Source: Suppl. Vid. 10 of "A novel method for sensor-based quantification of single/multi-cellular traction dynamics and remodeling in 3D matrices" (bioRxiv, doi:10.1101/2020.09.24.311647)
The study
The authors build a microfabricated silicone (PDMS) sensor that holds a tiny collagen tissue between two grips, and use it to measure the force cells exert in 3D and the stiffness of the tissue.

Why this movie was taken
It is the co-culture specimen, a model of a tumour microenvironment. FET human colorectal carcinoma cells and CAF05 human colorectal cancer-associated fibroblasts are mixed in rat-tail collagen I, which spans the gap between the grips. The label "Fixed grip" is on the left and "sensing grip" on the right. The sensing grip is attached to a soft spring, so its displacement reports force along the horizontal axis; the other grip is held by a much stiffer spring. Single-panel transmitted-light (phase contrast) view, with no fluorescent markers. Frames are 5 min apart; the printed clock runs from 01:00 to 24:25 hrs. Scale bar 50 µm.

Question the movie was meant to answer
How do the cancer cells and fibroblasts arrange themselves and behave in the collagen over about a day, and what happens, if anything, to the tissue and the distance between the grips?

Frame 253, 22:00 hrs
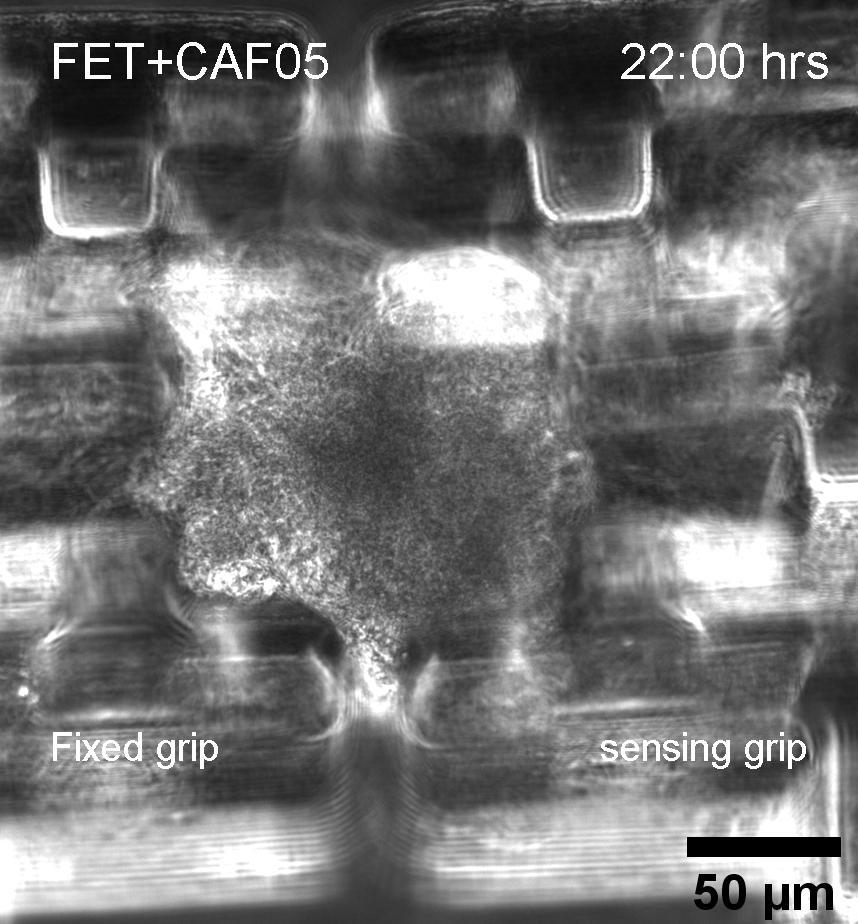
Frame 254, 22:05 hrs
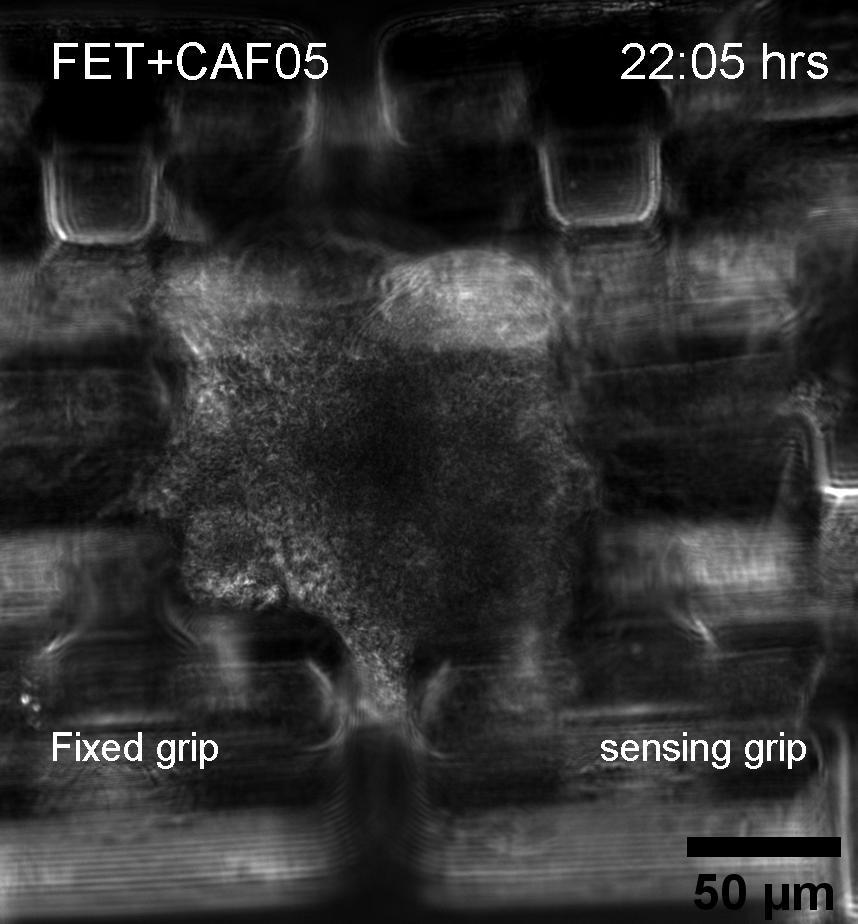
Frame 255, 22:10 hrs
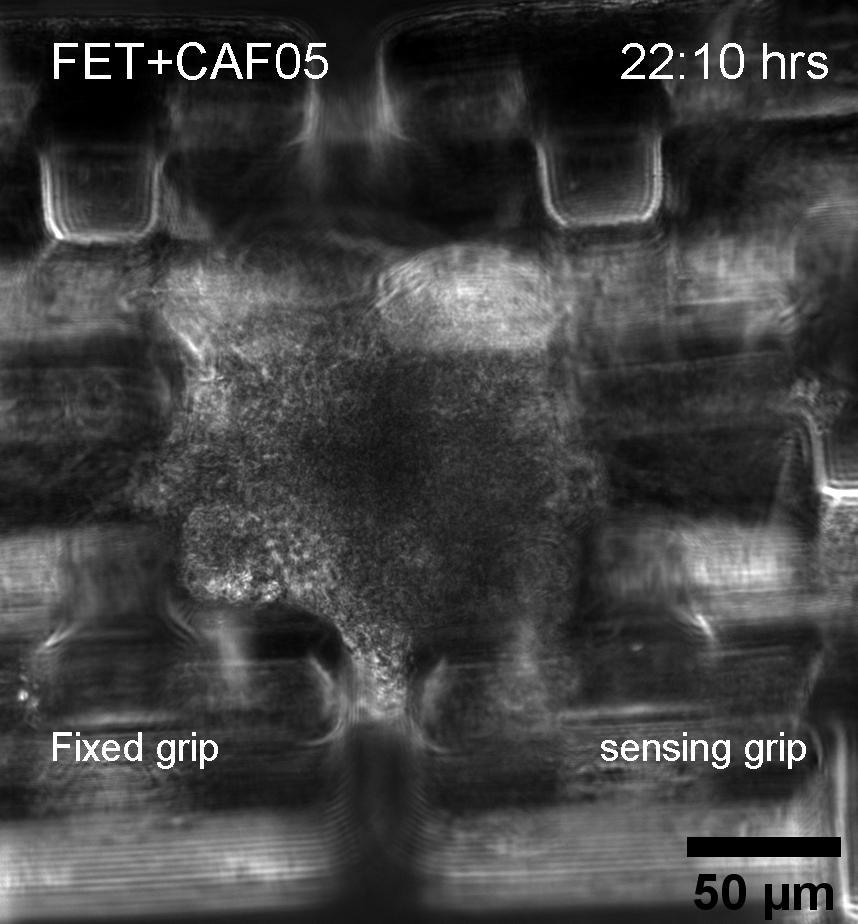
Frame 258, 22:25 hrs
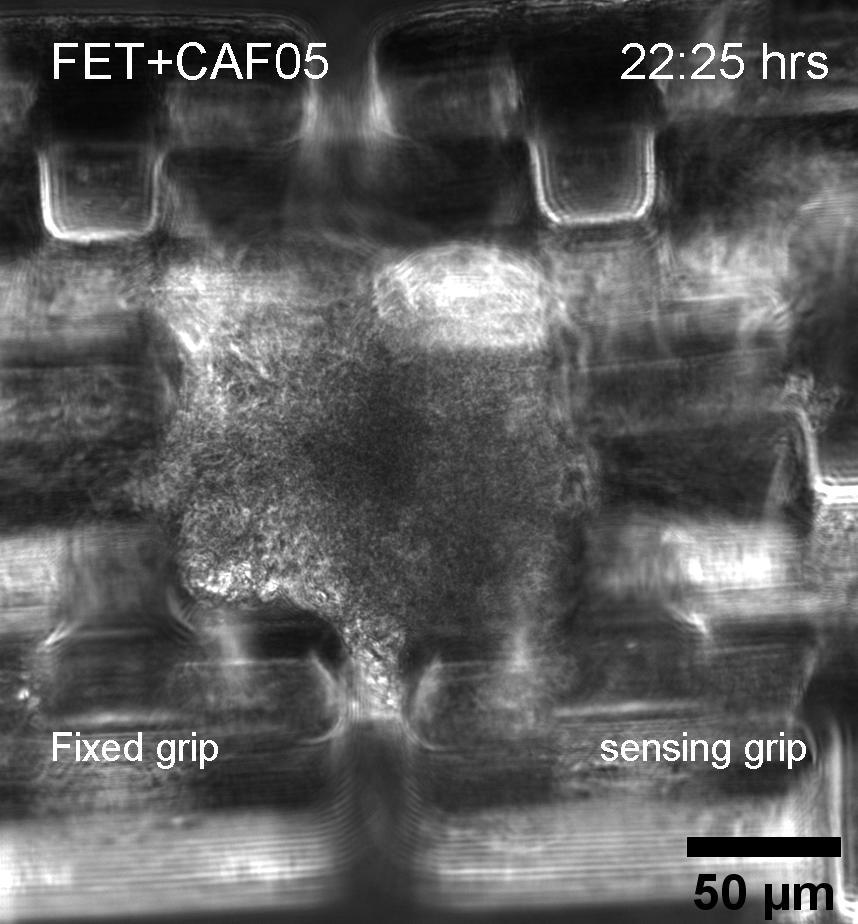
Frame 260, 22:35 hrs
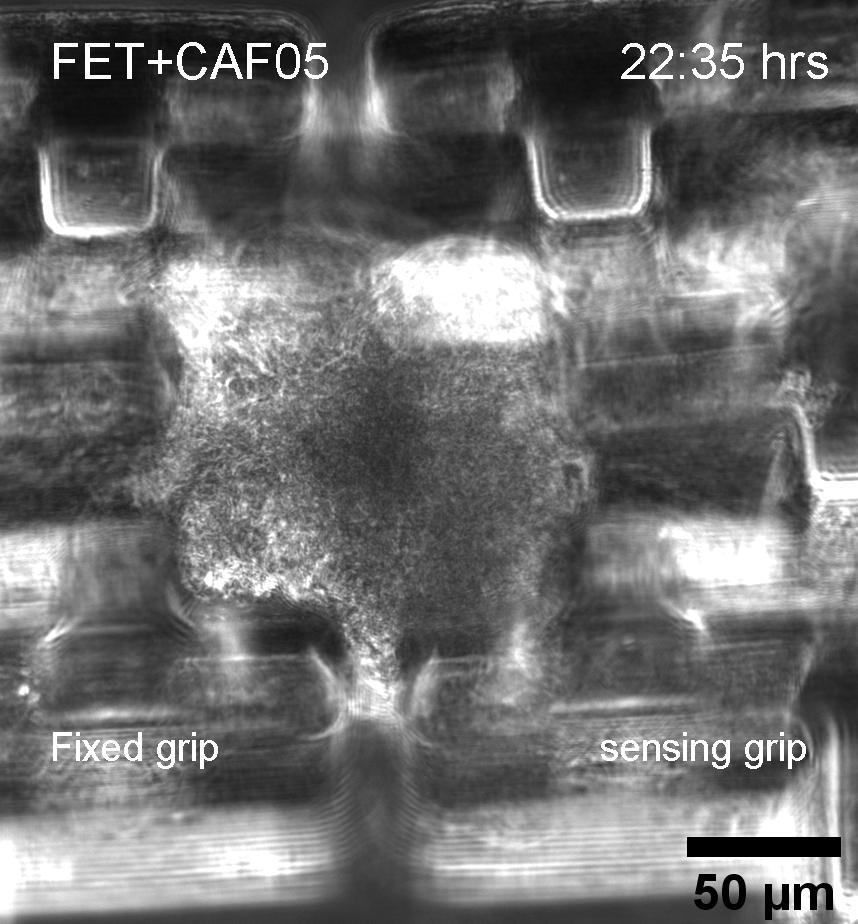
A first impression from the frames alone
Sudden loss of about 3 µm, a short delay, then full recovery within 30 min. Seen: the gap widens 2.5-3 µm within five minutes at 22:05 as the field dims and drops. It stays nearly still to 22:15, then narrows smoothly past its earlier value by 22:35. The field jumps back only near 22:35, without a matching jump in the gap. Established: the sensing spring can only pull its grip outward, so the return needs an inward load. Inference: the cells restore tension after a disturbance (tensional homeostasis). Temperature, osmotic or capillary effects on the gel or spring are alternatives, since brightness recovers over roughly the same period.

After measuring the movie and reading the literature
Tissue slackened when the picture dimmed, then retightened
In one small tumour-model tissue the force-sensing grip sprang back by almost 3 µm just as the picture went dark, then was drawn in again over half an hour and beyond its earlier position, probably because someone disturbed the chamber or the medium, although no log confirms this.

What is untested comes first: the cause and the part played by the cells. There is no log, no inhibitor and no disturbed cell-free sensor, and the event is one in one specimen.

The movement is real. Between 22:00 and 22:05 the grips part by 2.75 µm, the largest one-frame step in the movie; they hold for ten minutes, then close, crossing the 22:00 spacing by 22:35 (repeated by another method). The sensing grip moves almost as one body, the left grip hardly moves, and the tissue between is displaced in a gradient. Seven similar vertical field jumps in quiet periods changed the gap by 0.04 µm or less, so focus or stage motion is not the explanation. In force this is an estimated 8-13 nN, against ±1 nN cell-free noise.

The first account needs changes. The field returns at 22:30. A widening of about 2.2 µm had already begun at 20:50, with little dimming, and shortening had resumed by 21:20. Recovery does not stop at a set value: the gap ends 4.7 µm narrower than at 22:00, and 3.7 µm narrower than the 20:50 plateau. Tensional homeostasis is therefore not shown.

Brightness falls to about 40% in the same frame, returns gradually, and settles above its old level. Fogging or a changed liquid layer would do this, but that is inference. In Vid. 5 a similar dimming comes with parting of the grips, then closing and overshoot: 1 of 5 other movies, and 2 of 2 testable large dimmings. Vids 3, 4 and 8 had no such dimming and no such gap course in the windows tracked. Against a loss of cell force, the plotted force in Vid. 5 seems to keep climbing through its dimming.

I favour an outside disturbance (about 75%), followed mainly by cell contraction (about 55%); a passive response of gel or spring is the chief rival (about 30%).

The paper does not report it. It states that this tissue increases force "without force relaxation at any point", from a curve ending at about 20.7 h, just before the first widening. The nearest reported event is drop, recovery and overshoot around Y-27632 washout. Reversible tension loss in microtissues is known (PMC7203149), and another device avoided medium changes as disruptive (PMC9343955). What remains is a practical caution for one specimen. Opening the chamber on purpose, with live, blebbistatin-treated and cell-free sensors, would decide it.

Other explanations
1. Tensional homeostasis (return to a set tension): about 10%. For: the loss is made good, and an inward load is needed if the spring's rest position is unchanged. Against: no set point; the gap ends 4.7 µm past its 22:00 value and 3.7 µm past the 20:50 plateau, still moving; the disturbance itself fades.
2. Passive response of gel, spring or PDMS to temperature, osmolarity or flow as the larger part: about 30%. For: recovery parallels brightness; Vid. 5 force plot. Against: long shortening past the old level, though not decisive. Needed test, not available: cell-free sensor under the same disturbance. Suppl. Fig. 2 is an undisturbed cell-free sensor.
3. Equipment touching the sensor before the stretch test: about 10%. For: 10-15 sensors share a dish, and a piezo stage pushes the support spring in such tests. Against: the left grip moves only about 0.5 µm and no tool is seen.
4. Focus or optical illusion: under 5%. 5. Spontaneous cell relaxation or tearing: under 5%; it would have to coincide by chance with the dimming. Trigger and mechanism overlap, so figures do not sum to 100%.

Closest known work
Nearest: source preprint 10.1101/2020.09.24.311647 (opened), Y-27632 and washout on CAF05, Fig. 5B: same device and fibroblast line, force falls about 60% in 20 min, regains its level in about 1 h and then exceeds it. Here there is no stated drug, a smaller loss and a dimmed field. PMC7203149 (opened, passages): 3D microtissues lose prestress under large stretch and recover in about 160 s, and tensional homeostasis is discussed; same: reversible tension loss; differs: known stretch, faster, returns to the original value. PMC9343955 (opened, passages): medium was not changed, to prevent disruption of the gel-wire configuration; same: handling treated as a hazard; differs: no transient in the passages read. PMC6702460, PMC4951163: abstracts only. What is left as new: only an unreported transient in this one specimen. Five searches for recovery, cooling, medium change or condensation gave no direct match, which is weak evidence of absence.

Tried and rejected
Focus or stage jump as cause: rejected. Repeated or spliced frames: none seen around the event. Right-edge track before about 15 h and lower-right block track failed (edge out of field; printed label in box) and were dropped. Automated digitising of the Vid. 5 force plot failed at overlapping markers, so it was read by eye. Fixed-template tracking in Vid. 5 correlated poorly and was replaced by frame-to-frame chaining. The Vid. 9 start is uninformative (drift). Vid. 3 control tracking is noisy.

